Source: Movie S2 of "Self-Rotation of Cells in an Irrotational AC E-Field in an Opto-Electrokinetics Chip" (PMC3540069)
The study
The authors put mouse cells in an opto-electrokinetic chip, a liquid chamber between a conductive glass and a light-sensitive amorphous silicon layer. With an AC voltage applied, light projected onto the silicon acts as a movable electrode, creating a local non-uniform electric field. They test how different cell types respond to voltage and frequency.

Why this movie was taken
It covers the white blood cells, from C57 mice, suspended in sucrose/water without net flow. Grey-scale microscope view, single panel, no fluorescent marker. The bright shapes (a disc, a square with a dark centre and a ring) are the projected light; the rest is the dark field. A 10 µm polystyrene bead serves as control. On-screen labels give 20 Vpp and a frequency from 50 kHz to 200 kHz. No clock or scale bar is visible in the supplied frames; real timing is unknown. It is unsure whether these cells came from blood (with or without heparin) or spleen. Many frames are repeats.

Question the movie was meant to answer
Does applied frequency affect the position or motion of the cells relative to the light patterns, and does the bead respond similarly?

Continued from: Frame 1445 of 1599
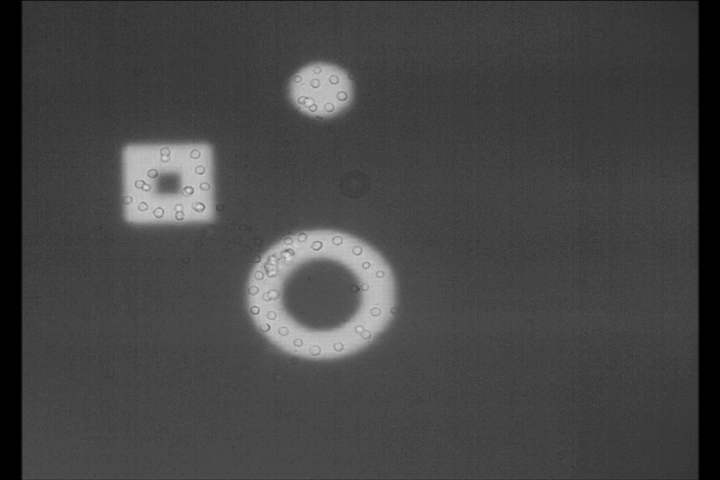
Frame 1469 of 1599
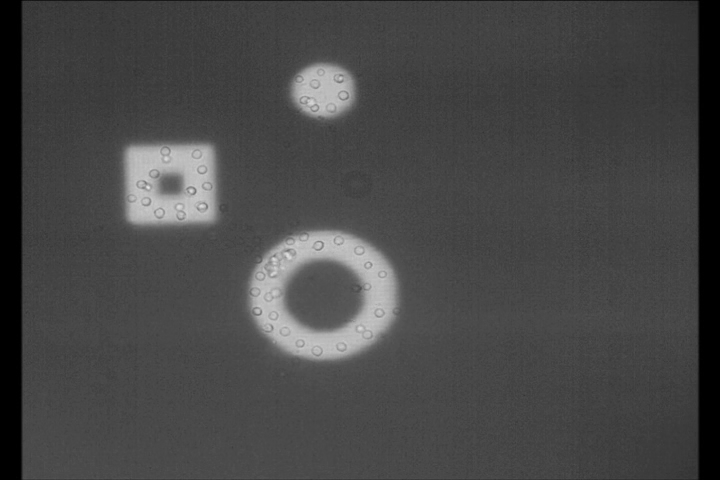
White blood cell recruitment by apparent positive dielectrophoresis continues slowly, and the disc now gains a stacked pair like those on the square. A dark cell waiting just outside the disc's rim disappears from there as the nearest resident becomes bright-centred and doubled, late in the interval. The newcomer has most likely come in and partly covered it, with only a slight shift of the resident.

On the square, the cell that had just reached the far border moves farther onto the light. Its neighbour slides steadily by about half a cell width, ending slightly closer to it. Simple repulsion by the newcomer does not explain that, so other neighbours or the local field shape probably contribute. A touching pair near the ring-facing border tightens, then loosens, another sign of reversible contact.

The ring's clump keeps its two groups with small internal adjustments. The dark cell beside the square still does not enter, and the bead shows no attraction. Nothing signals a frequency-driven reversal.

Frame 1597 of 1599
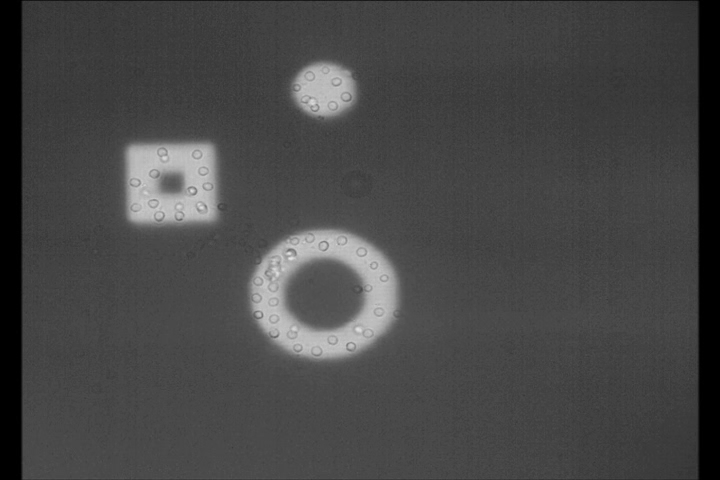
White blood cells end the movie still held on the light by apparent positive dielectrophoresis, but stacking proves transient. On the disc, the new pair stays overlapped until about frame 1540, then parts: the bright member moves to the rim, blurs and fades, while the sharp one settles farther in. A dark cell just outside the rim was there before they parted, so it is not the expelled partner. On the square, the pair nearest the far border separates in the same way at about the same time. Probably the upper cell of a stack lifts out of focus and loses its hold, though damage is possible. Another pair opens and overlaps again, and on the ring a touching pair spreads into two separate cells. Small changes in height probably tip dipole attraction into repulsion.

Recruitment continues: the ring's side away from the clump gains about two cells, and neighbours respace. The bead never responds, as does the dark cell beside the square.

Overall, the cells reversed from leaving the light to collecting there, consistent with a frequency-dependent crossover. Without visible frequency labels at the reversal, its value cannot be assigned. The bead kept its distance from the adhered cell while the light shifted about half a cell width relative to both, so it was probably stuck and is a weak control.

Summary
White blood cells in sucrose/water behave as small electrical objects. A thin insulating membrane encloses a conductive interior, so the field induces a dipole whose strength relative to the medium depends on frequency. From other work, the membrane screens the interior at low frequency and cells are pushed from strong field; at higher frequency current crosses the membrane capacitance and cells are pulled in.

No clock is visible, so times are frame numbers. Cells showed no resolvable response through frame 245. From about 260 they left the lit square and ring, which were nearly empty by about 330; at about 390 they abruptly returned. This fits negative followed by positive dielectrophoresis. By 557 they were accumulating on the light; recruitment continued unevenly, with a surge by 1261 and arrivals until 1597. Isolated cells spaced themselves apart, while crowded ones formed chains and overlapping pairs that repeatedly broke and re-formed, probably through dipole repulsion side by side and attraction along field lines, as modelled for similar particles in other work (PMC6190311). The bead stayed in the dark throughout.

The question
Partly answered. Most cells reversed from leaving the light to collecting on it, with the turn at about frame 390, and later frames (557, 1025, 1261, 1597) show the attraction persisting. This fits a frequency-dependent switch, but the 50–200 kHz range appears only as an opening label. The movie therefore cannot assign a crossover frequency, or by itself prove that frequency caused the reversal. Two outside observations agree with it. In the paper's companion Movie S1, lymphocytes at 20 Vpp and 40 kHz stay outside the light spot. In other work, cultured monocytes in a sucrose buffer switched from repulsion to attraction at 100–150 kHz and 20 Vpp (PMC7345647).

The bead did not respond similarly: it neither left nor approached the light. However, from frame 213 on it kept nearly the same distance from a cell that also never moved, while the light shifted by about half a cell width relative to both. The bead was therefore probably stuck to the chip, so its stillness neither establishes a different polarizability nor rules out flow. The better evidence against a one-way flow is that free cells left and returned on several sides of the patterns.

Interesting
1. Some cells or cell-like objects never joined the light: faint ones between square and ring, and a dark one beside the square late on (frames 1389–1597). They could be damaged, stuck or a different leukocyte type. Confidence is high that responses differ, low on why. Test with a viability dye and lineage markers (CD3, B220, Ly6G) during a stepped frequency sweep.

2. Bright, apparently raised cells repeatedly blurred or slipped off the light: on the square by about 490, by about 600 and between 1025 and 1261, and at the disc's rim between 1540 and 1597. The upper cell of a stack may simply be too high to hold. Alternatively, prolonged field exposure might permeabilize membranes, leaking ions and lowering polarizability. Confidence is moderate that loss goes with stacking, low on damage. Test with propidium iodide and focal stacks, comparing voltages and field-off controls.

3. Neighbours spaced out, yet others overlapped reversibly (frames 1389–1597). Contact may be set by dipole orientation and height rather than adhesion. Confidence is moderate. Test by switching the field off, blocking integrins and imaging from the side.

